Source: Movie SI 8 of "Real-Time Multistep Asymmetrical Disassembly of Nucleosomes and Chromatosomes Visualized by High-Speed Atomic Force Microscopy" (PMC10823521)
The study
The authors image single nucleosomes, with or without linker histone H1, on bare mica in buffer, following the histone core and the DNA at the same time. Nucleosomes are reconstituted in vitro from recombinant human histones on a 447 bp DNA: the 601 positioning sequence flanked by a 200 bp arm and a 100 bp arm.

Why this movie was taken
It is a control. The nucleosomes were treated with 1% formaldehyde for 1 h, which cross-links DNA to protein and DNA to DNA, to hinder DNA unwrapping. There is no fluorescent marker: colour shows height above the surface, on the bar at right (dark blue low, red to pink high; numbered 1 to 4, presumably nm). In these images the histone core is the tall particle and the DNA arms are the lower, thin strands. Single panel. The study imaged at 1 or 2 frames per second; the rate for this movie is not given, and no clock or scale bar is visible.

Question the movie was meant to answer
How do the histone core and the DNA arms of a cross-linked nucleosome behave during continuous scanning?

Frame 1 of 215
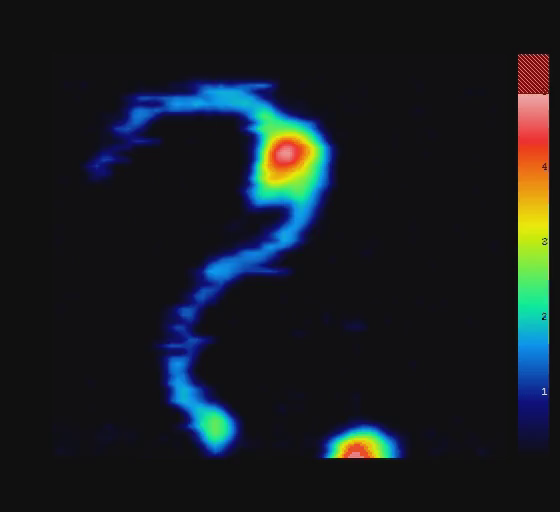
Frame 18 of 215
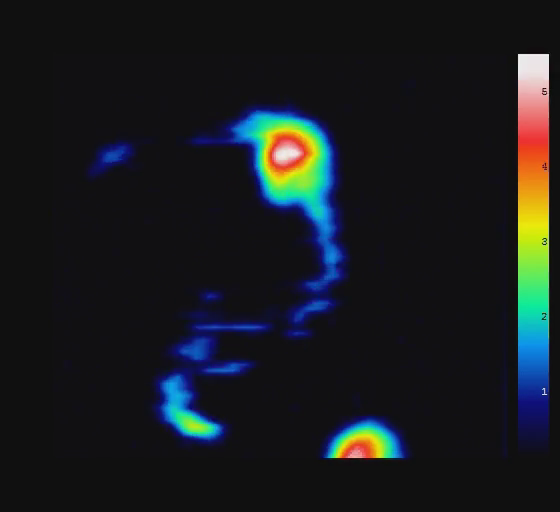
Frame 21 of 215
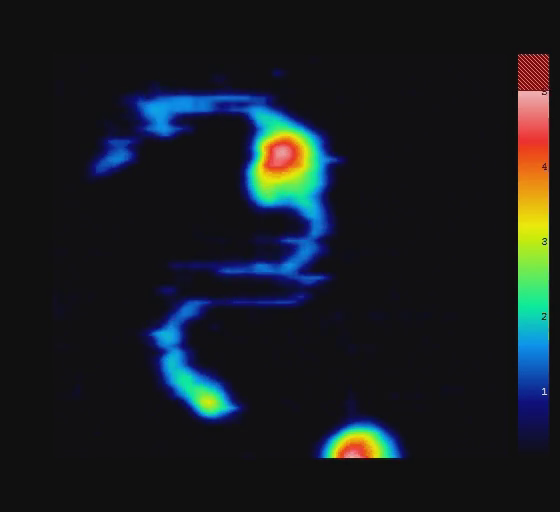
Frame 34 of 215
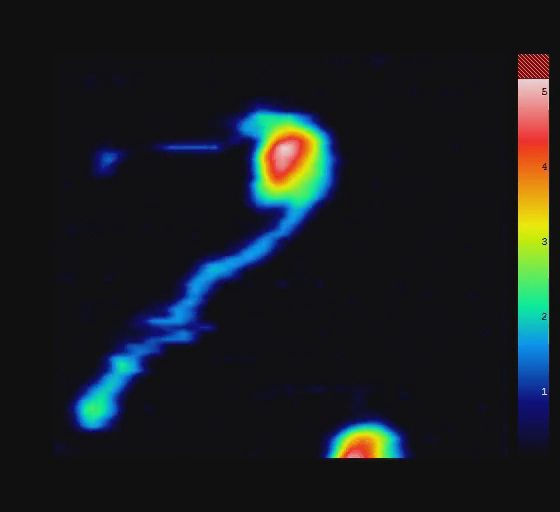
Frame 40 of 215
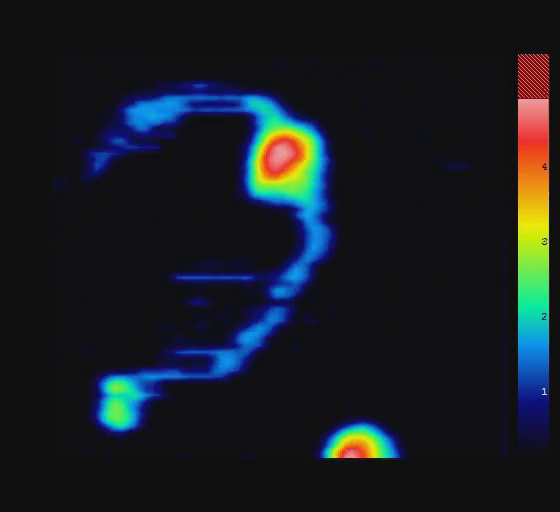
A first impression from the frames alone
The arms leave nearly opposite sides of the core, a wider opening than full wrapping predicts. Seen: the two arms exit from roughly opposite faces of the core throughout, and in frames 172-178 and 210 they point almost directly away from each other. Established: about 1.65 turns of wrapped DNA should bring the arms out at an acute angle on the same side, while a near-straight-through path corresponds to roughly one turn. Inference: the cross-linked particle may have been fixed already partly open, or the arms are bent by mica contacts right at the exit, or the disc is tilted so that projection misleads. The arm lengths (short about 0.6 of long) do not show the tens of extra base pairs that one turn would release, so geometry and length disagree. That conflict matters for a control meant to represent a locked, fully wrapped state.

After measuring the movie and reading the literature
Locked nucleosome holds its DNA arms apart
In one chemically cross-linked nucleosome the two DNA tails leave nearly opposite sides of the protein core in most frames, but the images cannot tell whether some DNA was already unwrapped or whether the particle's pose and bends at its edge only make it look open.

What cannot be tested here comes first: I have one formaldehyde-fixed molecule, no stated image scale, and no tilted-particle simulation. The cause of the wide opening is therefore untested.

What is seen: a fully wrapped nucleosome should send its two DNA arms out on the same side. In this control they leave from almost opposite sides of the core. In 152 of 182 measurable frames the exit positions are within 30 degrees of exact opposition; 30 are not, and 33 of 215 frames could not be measured. The median is 164 degrees and every epoch is wide; a second detector agrees. The directions of the arms are looser: median 141 degrees, above 150 in only 49 of 141 frames and below 90 in 15. So 'opposite positions' is right, and 'straight through' is right only sometimes.

Is the particle partly open? A minimal flat-disc simulation gives 18-29 degrees for 147 bp wrapped and 161-163 for 97 bp. Alone, that favours about one turn, against my preferred mixed reading. It leaves out tilt, pitch, pinning and tip shape.

The claimed conflict between angle and length cannot be settled. If the bar in Fig SI 8 is 20 nm, the arms sum to ~165 nm, more than the whole DNA; scales from published volumes give ~144 or ~114 nm. The scale-free ratio, ~1.56, is below full wrapping (1.89) and a symmetric 97 bp state (1.73), and near the authors' untreated 1.6. That untreated molecule opens only ~95 degrees, in 4-8 frames, which suggests that wrapping alone does not set the angle.

A strongly tilted disc is disfavoured by the 4.3-5.1 nm height; DNA along the right flank is not needed, since the second particle has the same skirt. In the DMS-fixed movie, though, DNA curls beside the core and the angle grows from 86 to 150 degrees with radius. Repetition is not established: one other cross-linked molecule is wide only far out, and the untreated one is not wide.

The authors show this molecule (Fig SI 8) without measuring its angle, state that no unwrapping is seen, and warn that angle mixes wrapping with pose; their rotated nucleosome map has no arms. Wide angles are a known minority of wild-type nucleosomes (PMC6726762). New here is only their persistence in one fixed molecule.

Verdict: real, of a known kind. Mixture of pose, bending and modest opening ~0.5; fixed partly open ~0.3.

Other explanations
A. Fixed partly open, about 90-107 bp wrapped (~0.3). For: 97 bp in the simulation gives vectors 161-163 and tangents 142-145 deg (Lp 50 nm), against 164 and 141 measured, at all scales; the authors' volume scale makes the arms too long for full wrapping. Against: minimal model; symmetric 97 bp predicts ratio ~1.73, measured 1.56, though tracing error or one-sided release could bridge it; the same volume scale gives ~144 nm where 97 bp predicts 127, so it fits neither state; published volume is high and steady at ~950 nm3, which argues against histone loss but not against unwrapping.

B. Strong tilt or on-edge disc (~0.1). For: the core is elongated in later frames, and angle rises weakly with elongation (rho 0.30). Against: height stays 4.3-5.1 nm where an upright disc would be ~11 nm (tip compression could weaken this); the authors report no rotation above 45 deg, which concerns change, not starting pose.

C. An arm running along the core's flank before peeling off (~0.05 as sole cause). Visible in the DMS movie. Here the right rim is wider (13-18 versus 8-10 px), but the second particle shows 15 versus 9, so a scan skirt suffices. DNA buried inside the skirt is not excluded.

D. Pure image artefact or repeated frames (<0.05): no two neighbouring frames are identical, and the geometry persists while the arms move.

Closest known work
PMC6726762 (opened): air AFM on poly-lysine mica; about 70% of wild-type opening angles are below 90 deg and about 70% above 90 in a destabilising H2A mutant. Same: wide angles on 601 DNA, read as more open particles. Differs: static populations in air; here one formaldehyde-fixed particle over 215 frames in buffer. What is left as new: only that a wide exit persists in this one fixed molecule.
PMC10823521 (source, opened): warns that angle is confounded by pose; does not measure this molecule.
PMC4117781, PMC4532510 (not opened; abstracts): partially unwrapped nucleosome states.
Six title/abstract searches of open papers found no report of this exact case; that is a limited search.

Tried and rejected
Iso-distance ring method for exits: failed because the core skirt closed the ring; replaced by radial crossings. DNA band on the right flank: matched by the skirt of the second particle. Absolute arm length as a test of wrapping: rejected because three calibrations differ ~1.45-fold. Automatic traces after ~f161 are unreliable, and some earlier upper-arm traces shortcut (e.g. f125). The long arm ends in a taller blob that may hide length, so the 1.56 ratio may be low.

